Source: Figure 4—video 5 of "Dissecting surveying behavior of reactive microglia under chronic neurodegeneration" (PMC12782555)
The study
The authors infect mice with prions, cut acute brain slices at different disease stages, and use time-lapse imaging to examine how microglia behave and interact with neurons, compared with slices from non-infected mice.

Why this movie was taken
It is one of several examples used to describe the behaviour of individual myeloid cells in infected cerebral cortex. The slice is from a Cx3cr1/EGFP mouse (EGFP replaces part of the Cx3cr1 gene) infected with the SSLOW prion strain, at the sub-clinical stage (111–113 days after intraperitoneal inoculation). Green: EGFP, expressed in myeloid cells, including microglia. Blue: Hoechst, a DNA dye used here to show neuronal nuclei. Single panel; 10x objective, z-stacks of 10 planes about 2 µm apart, one frame every 5 min over 3 h. Scale bar 20 µm. A dashed rectangle marks the EGFP-positive cell of interest in the first frame; dashed circles numbered 1–6 mark neurons chosen by the authors. These marks are in the same place in the first and last frames. No experimental clock is printed; the player bar counter is playback time only.

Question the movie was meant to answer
What do the body and processes of the marked cell do over time, and what contact, if any, does it have with the marked neurons?

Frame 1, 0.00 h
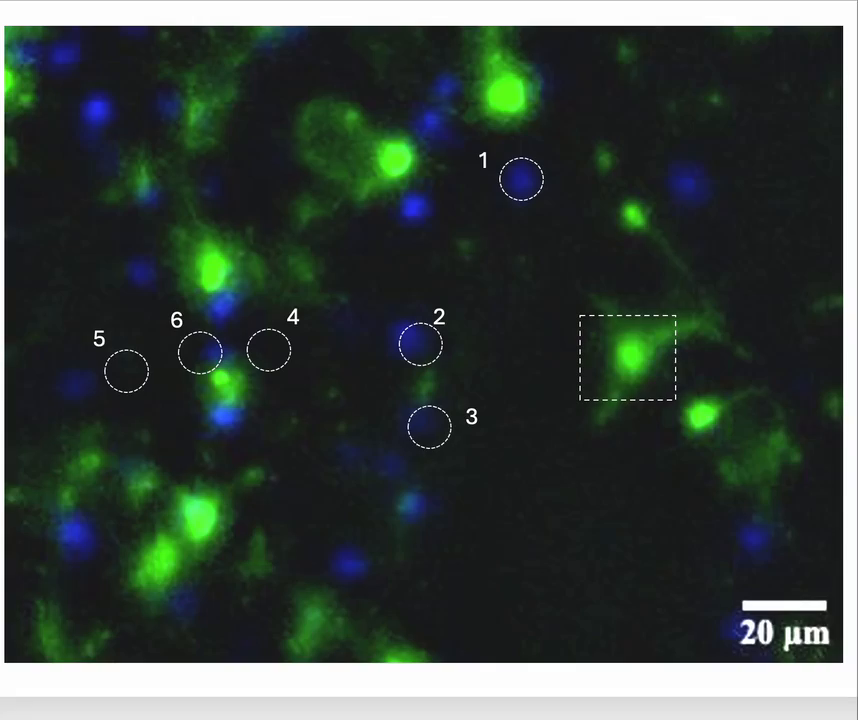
Microglia are the resident immune cells of the cortex. In healthy tissue their bodies stay mostly in place while fine processes extend and retract, sampling synapses and neuronal bodies. Cx3cr1, whose promoter drives EGFP here, is the receptor for neuronal fractalkine, one signal by which neurons restrain microglia. In prion disease, misfolded PrP accumulates and microglia become reactive, with thicker, fewer branches; in SSLOW-infected cortex they partially wrap neuronal bodies, increasingly from about two weeks before clinical onset [PMC11601909]. This slice, taken before clinical signs, tests whether one such cell stays in place and surveys with its processes or moves its whole body between neurons.

The myeloid cells already look reactive: many have rounded, bright bodies and short, thick extensions rather than a fine, even arbor. Two send dim, curved sheets around rounded spaces about the size of a neuronal body, which suggests envelopment, though no clear nucleus shows inside. The marked cell is polarized, with a broad process that branches away from the numbered circles and a shorter one on the opposite side. It touches none of them: circles 1–3 lie roughly 50 µm away, and 4–6 about 85–120 µm. The circles do not all sit on nuclei now. Circle 1 does, but 2 and 3 hold off-center nuclei, 6 catches only the rim of one, and 4 and 5 are empty. They may mark where those neurons lie at another time, or the neurons may be out of focus.

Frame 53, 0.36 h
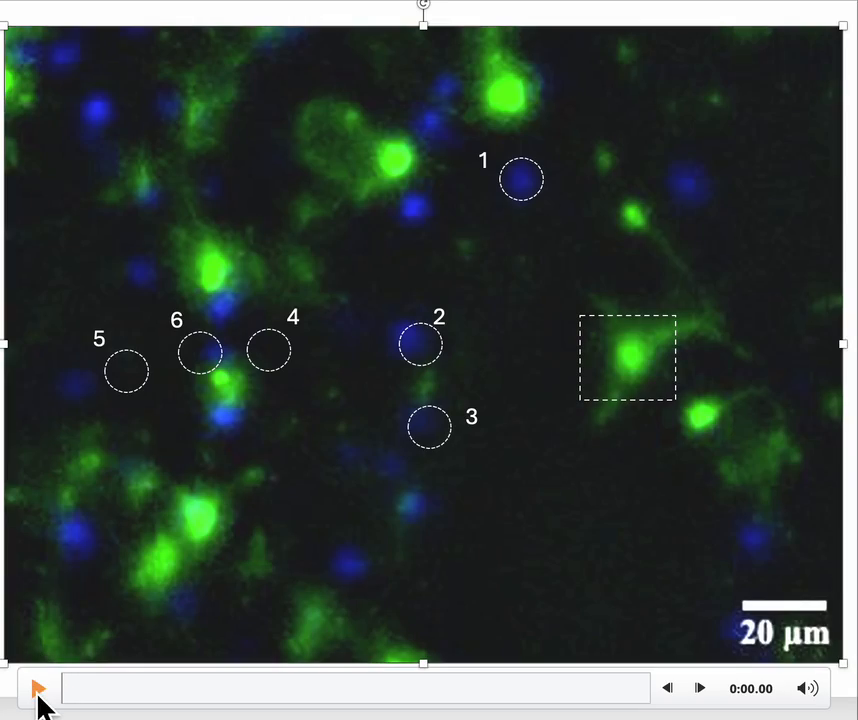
Nothing about the marked cell's behavior can be read from this interval: its body, broad branching process and shorter opposite process are identical throughout, as are every other myeloid cell and Hoechst-stained nucleus. The player still reads zero, so this is almost certainly the opening image held before playback, and the labelled 0.36 h is probably not elapsed time in the tissue.

The stillness is therefore no evidence that the cell is stationary or that the envelopment-like sheets on neighboring cells are stable. In other brain slices and in vivo, living microglia move their process tips by about a micrometer or more per minute, so some 20 minutes of real time should have changed at least the fine extensions. The cell's starting state stands: polarized and not touching any numbered neuron.

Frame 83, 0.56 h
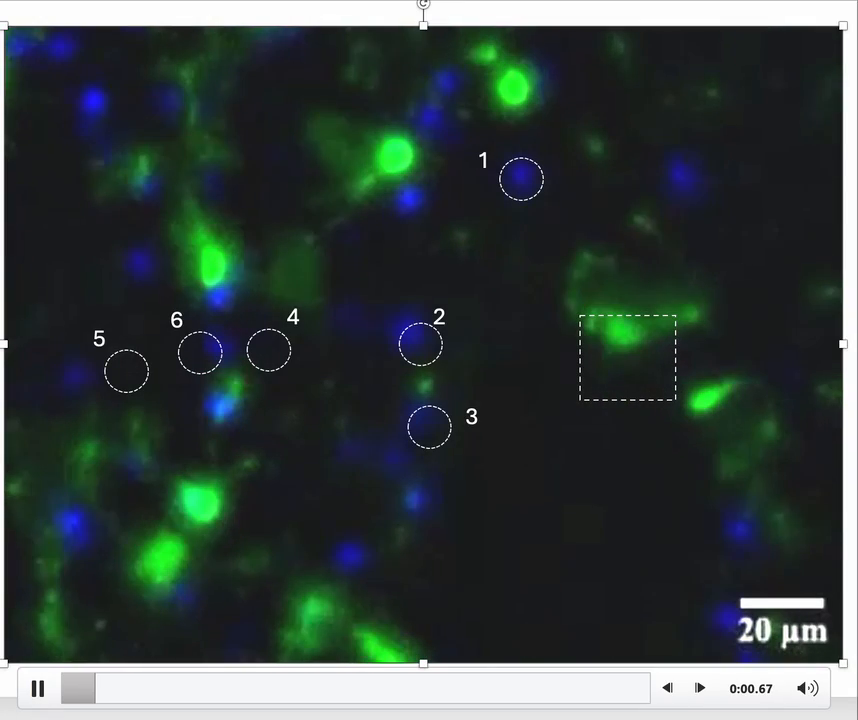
The marked cell is reversing its polarity: it withdraws the short process on its far side and spreads a new membrane sheet from the opposite flank. This begins as a small lobe beside the body and grows into a curved, veil-like arc, while the broad branching process stays but ends more bluntly. Its body moves several micrometers toward the new sheet; nearby nuclei shift about 2 µm the same way, so only about 3–4 µm is probably real translocation. Branched actin assembly probably pushes the sheet while myosin contraction pulls in the rear. The sheet narrows the gap to neurons 1 and 2, yet still falls roughly 15–30 µm short of both.

The player has advanced by what look like two acquired frames, so this took about 10 minutes. A neighbor's rounded sheet shrinks as it extends a straighter process, suggesting that such cups are transient probes rather than stable envelopment. The thin, bulb-tipped process beyond the marked cell fades, through retraction or loss of focus.

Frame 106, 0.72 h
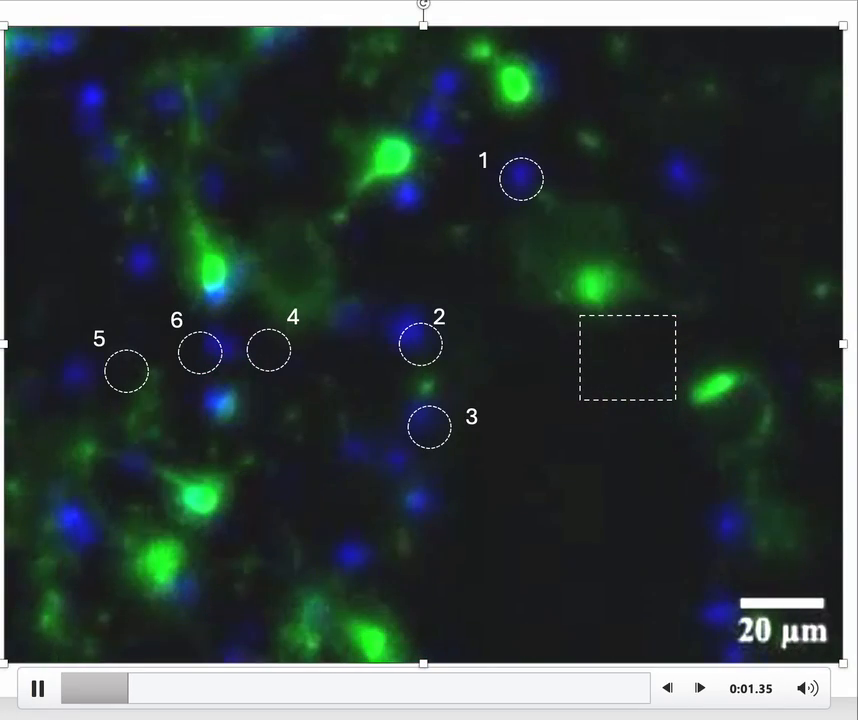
The marked cell is now migrating as a whole: its body has left its starting site and travelled about 12–13 µm toward neuron 1 in roughly 10 minutes, while nearby nuclei shift only about 1 µm. The sheet that appeared earlier acts as its leading edge. It spreads first as a veil with brighter patches at its margin, perhaps ruffles, then as a broad, dim, probably thin lamella, while the body follows and rounds up. The formerly broad branching process thins into a trailing tail and is largely withdrawn, consistent with actin-driven advance and myosin-driven retraction of the rear.

A faint tip now reaches the rim of neuron 1's circle. This may be first contact, but overlap at different depths could look the same; neuron 2 remains well out of reach. Most bright neighbors keep their bodies nearly in place over the same ten minutes, so the tissue is not carrying the cell along. The dim sheet that a neighbor holds above circle 4 also widens, suggesting local probing without a comparable shift of that neighbor's body.

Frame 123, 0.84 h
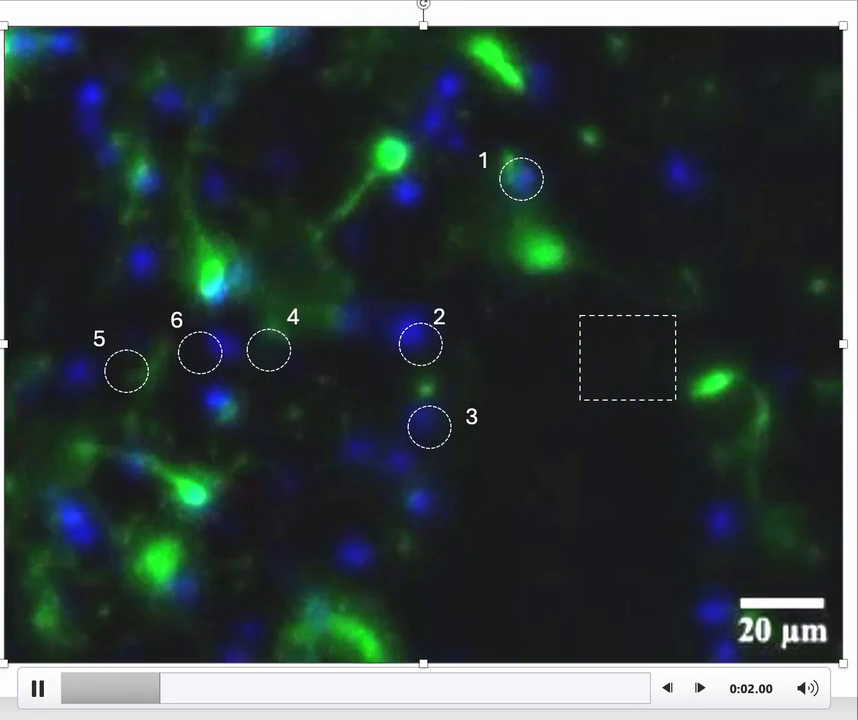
The marked cell continues to migrate toward neuron 1 and probably now makes contact with it. Its body advances about 14–15 µm in two acquired frames, or roughly 10 minutes, while nearby nuclei barely shift, so this is true translocation at about 1.5 µm/min. At first the body moves up within a broad, dim lamella, whose small brighter tip stays at the neuron's rim and strengthens. In the second step the lamella narrows toward the neuron, EGFP over its nucleus rises to about three times the earlier level, and a bright patch forms on its far side. The tip at the rim was therefore probably the start of one extension that climbs over or around the neuronal body, with a faint thin tail left behind. Overlap in depth, or a process from the neighbor beyond, remains possible.

That neighbor stretches into a rod, and another at the tissue's lower edge spreads into a curved band, so rapid reshaping is not unique to the marked cell.

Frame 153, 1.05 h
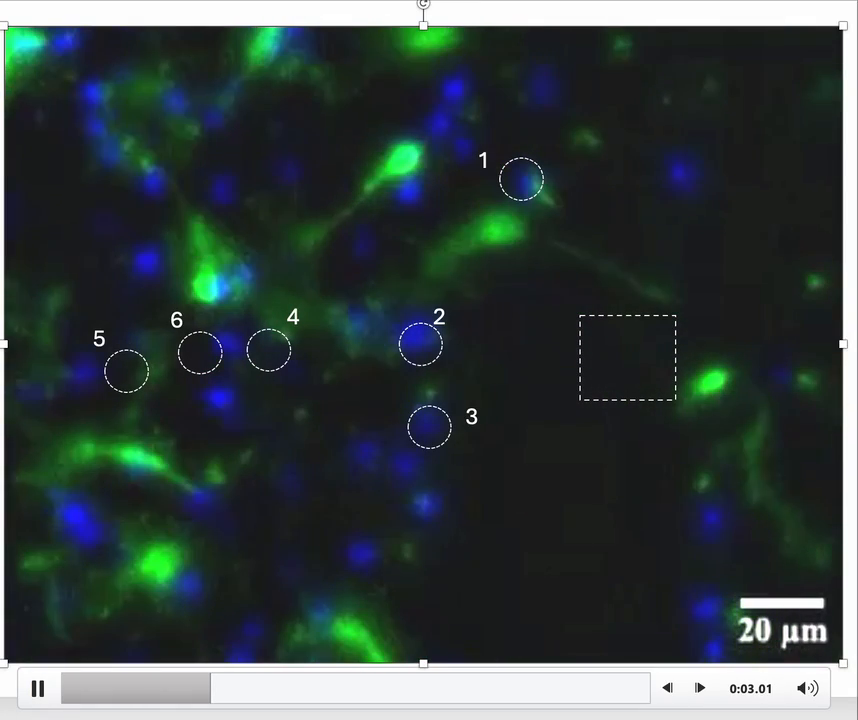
The marked cell does not stay with neuron 1; it passes alongside and sends its front to neuron 2. Over about 15 minutes of tissue time, its dim lamella first fans out past neuron 1, still overlapping the nucleus, while the body advances about 6 µm. The body then swings about 9 µm past the neuron and nearly stalls. A blunt front lobe brightens and points obliquely toward neuron 2. Ahead of it the thin lamella already reaches that neuron's upper edge, where a brighter patch forms, although the neighboring sheet above circle 4 may add to this signal. A thin tail, about 30 µm long, points back toward the starting site, probably a process still adhering to the matrix.

Neuron 1's nucleus loses the overlapping EGFP as the cell turns, so that contact lasted only about 5–10 minutes. A later streak on its far side does not clearly connect to the cell. Beside neuron 2, on the side facing the starting site, a compact EGFP-positive body appears in one acquired frame and is gone in the next, probably membrane passing through the focal planes.

Whole-body migration is not particular to this cell: the rod-shaped neighbor moves away, and a cell below neurons 5 and 6 slides its body about 14 µm into its own process.

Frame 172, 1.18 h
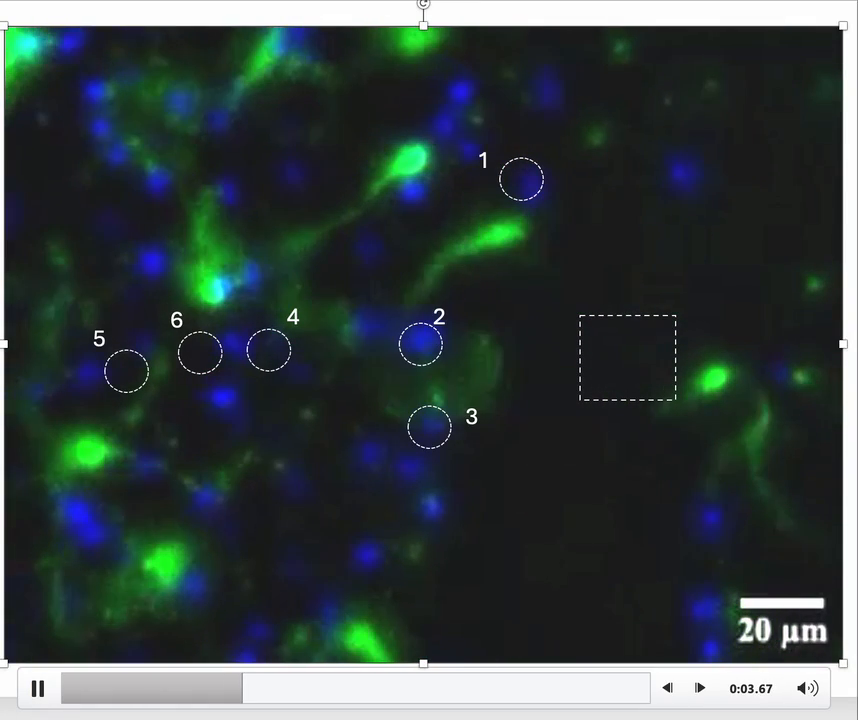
The marked cell now turns its front toward neurons 2 and 3, having let go of its old anchor while its body stays almost still. Over about 10 minutes of tissue time, it first stretches between the front lobe and the tail, which brightens and joins the body clearly. By the second acquired frame the roughly 30 µm tail is gone, probably pulled in by myosin contraction once its adhesions released, and the front has become a tapering process almost at neuron 2's rim.

In that same step, a dim, rounded sheet about 25–30 µm wide appears around the space between neurons 2 and 3, overlapping both rims. It is probably this cell's new lamella, enclosing parts of both neurons at once. Its link to the process is faint, so a neighboring cell or membrane rising into focus remains possible. Neuron 1 no longer overlaps EGFP.

Below neuron 5, another cell contracts its elongated form into a round body about 11 µm away, leaving beaded traces.

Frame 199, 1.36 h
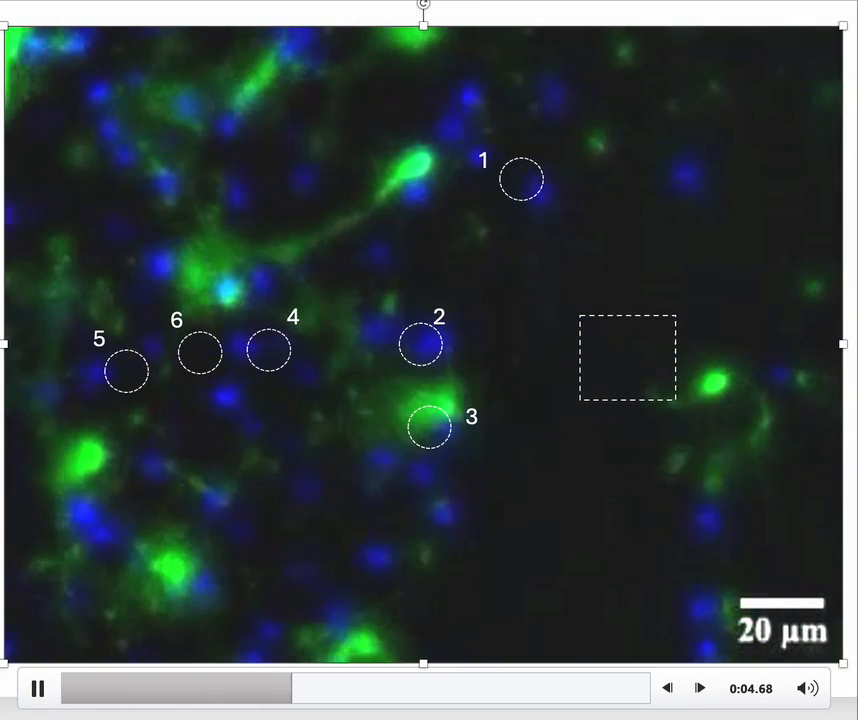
The marked cell now flows into the lamella it had spread ahead of it, passing neuron 2 and arriving at neuron 3. Its EGFP-bright mass advances roughly 15–18 µm in each of three acquired frames, about 45 µm in 15 minutes, while nearby nuclei shift only about 3 µm. At about 3 µm/min, this is its fastest run so far.

The body first shortens and draws up its rear, then the cell stretches along neuron 2, where EGFP covers the nucleus in one acquired frame and joins the sheet, and finally it gathers brightly beside neuron 3. This continuity supports my attribution of the sheet to this cell. The lamella probably established adhesions before actomyosin contraction pulled the body through; a small bright protrusion beyond neuron 3 appears and then withdraws.

Neuron 2's nucleus remains, clear of EGFP except perhaps a small remnant beside it, so contact lasted no more than several minutes and was not engulfment. EGFP now fills much of circle 3, but neuron 3's nucleus has drifted to the circle's rim and lies at the edge of the bright mass. This fits close contact along one side rather than wrapping, though overlap in depth remains possible.

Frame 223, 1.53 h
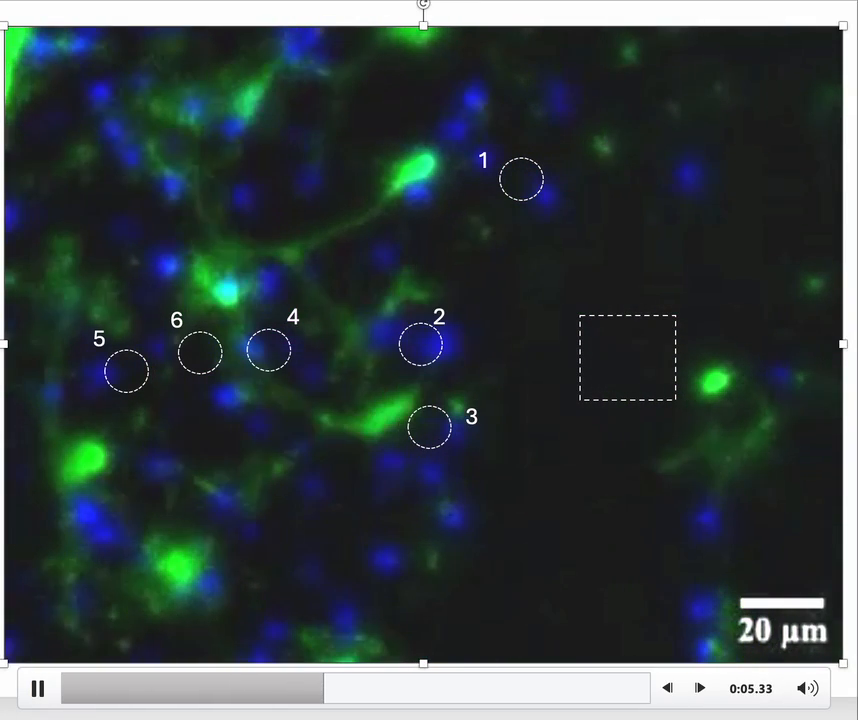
The marked cell leaves neuron 3 almost at once and turns toward the group around neuron 4. In the first of two acquired frames, about 5 minutes apart, it draws its bright mass off the neuron into an elongated body with a broad front and a short side branch. In the second, the branch is gone, the body compacts into a spindle, and the front narrows into a process reaching toward neuron 4. EGFP over that neuron's nucleus roughly doubles, but a dim strand from the neighbor above also ends there, so the marked cell need not be touching it yet. Its body advances about 11 µm, mostly in the first step, while nearby nuclei shift about 2 µm the other way, so this is real migration. The cell has probably tested two directions and kept one protrusion, with actomyosin drawing in the rest.

Neuron 3 showed no lasting wrapping: its nucleus, now just past the rim of its circle, persists with only a small EGFP spot beside it.

The neighbor beyond the starting site keeps its body still and remodels only its processes, so surveying and migration coexist here.

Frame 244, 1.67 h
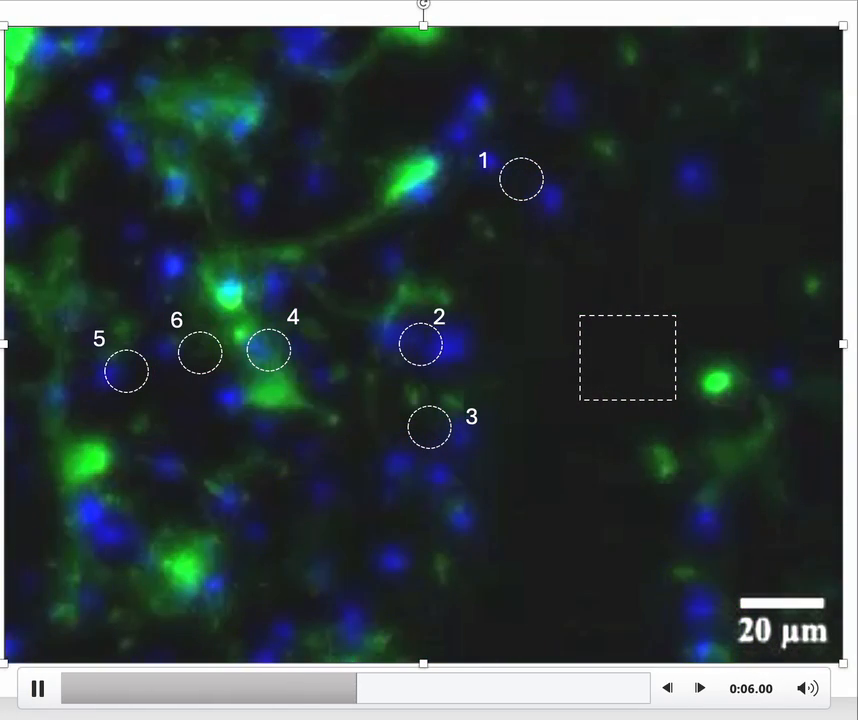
The marked cell reaches neuron 4 by repeating its two-stage advance, first spreading a lamella and then drawing its body into it. In the first of two acquired frames, its narrow front broadens into a dim sheet just short of the neuron while the bright body moves up about 11–13 µm. In the second, the body fills that sheet and advances about 15 µm more, becoming triangular with a thin, bead-tipped tail pointing back toward neuron 3. Nearby nuclei shift only about 1 µm the other way. At nearly 3 µm/min, this matches its earlier fast run, probably with actin extending the front and myosin contracting the rear.

EGFP now runs along neuron 4's flank to a bright spot beneath the neighboring myeloid cell. The marked cell may be squeezing past the neuron or touching that neighbor, but a small bulge appeared on the neighbor one frame earlier, so the spot could be the neighbor's own process. Neuron 4's dim nucleus persists, with no sign of engulfment.

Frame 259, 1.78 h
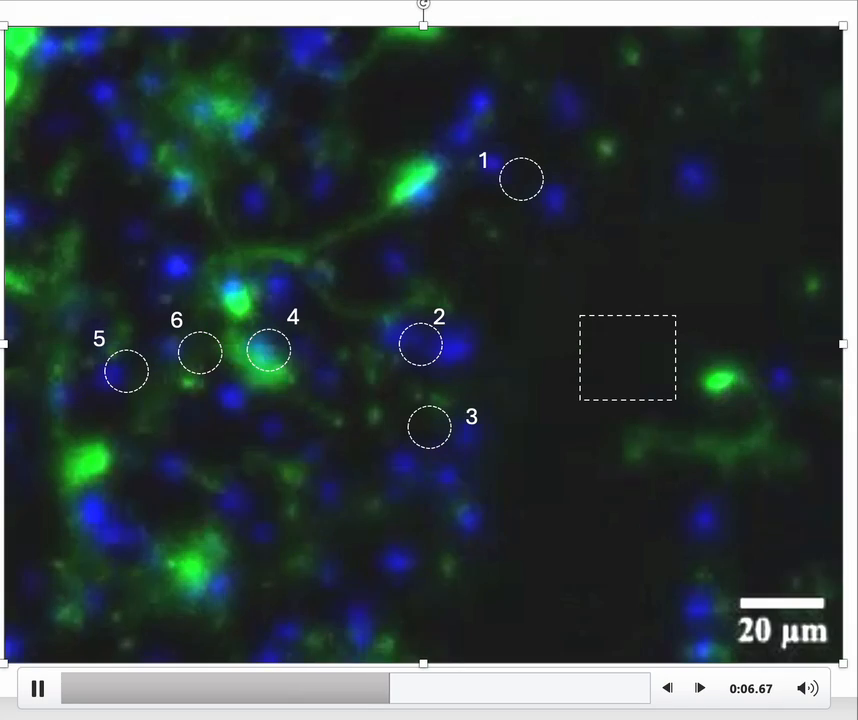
The marked cell slows at neuron 4 and moulds itself around it instead of passing straight by. Over two acquired frames, about 10 minutes, its body advances only about 7 µm, against roughly 15 µm in the last step of its run. It first draws in the bead-tipped tail, rounds its rear and spreads a dim sheet along the neuron toward the neighboring myeloid cell and circle 6, short of neuron 6's nucleus, which still lies beyond that circle. It then withdraws much of that sheet and becomes a crescent around the side and base of neuron 4. This is the closest fit to a neuronal body so far, probably an actin-supported partial cup. The Hoechst-stained nucleus persists with EGFP over much of it, so nothing shows engulfment, and overlap in depth remains possible.

The bright spot beneath the neighbor disappears in the first step, so it marked at most a brief contact. Beyond the starting site, the compact bright cell barely moves its body while the dim sheet it holds through a thin, curved process extends a broad, blunt lobe about 20 µm, so it surveys from a fixed position.

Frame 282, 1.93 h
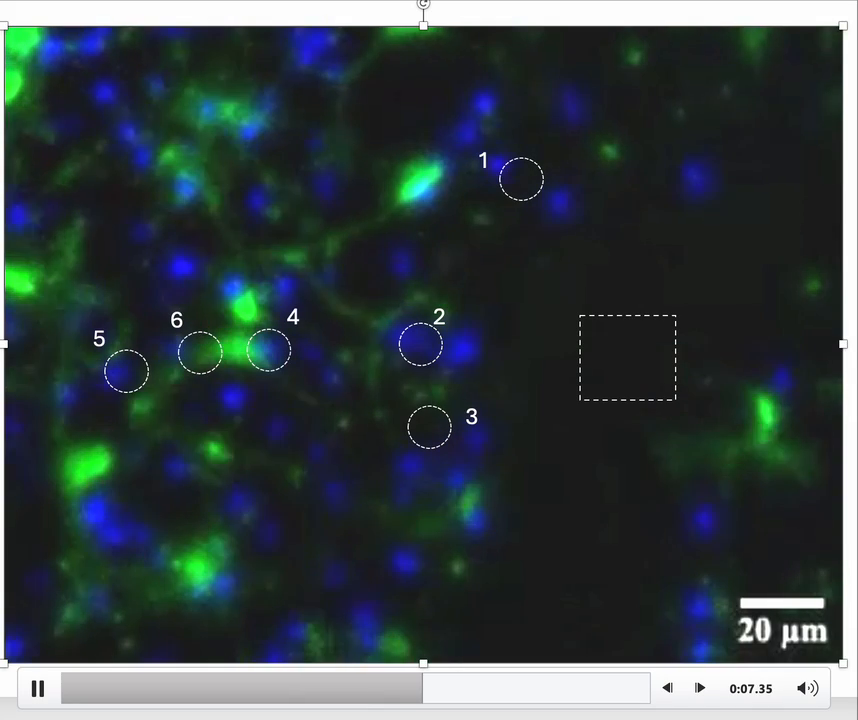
The marked cell begins to open the cup it had formed around neuron 4 and slides into the gap toward neuron 6, so this was a longer stop rather than stable envelopment. Over two acquired frames, about 10 minutes, it first draws the crescent back along neuron 4's flank with little displacement. Its body then shifts about 4 µm between the neurons while nearby nuclei drift about 1 µm the other way. It forms a band reaching into circle 6, whose neuron still has its nucleus at the far rim, with the band's rear at neuron 4's edge. Neuron 4's nucleus persists; EGFP over it falls by about a third but remains well above the level before the visit, so contact probably continues. A faint strand continues to a small lobe just short of neuron 5, probably its next leading process, though a neighbor's process is possible.

Beyond the starting site, the compact bright cell stretches into a hook along its thin process, then moves about 14 µm into its dim sheet. The sheet was therefore its lamella, suggesting the same extend-then-pull migration.

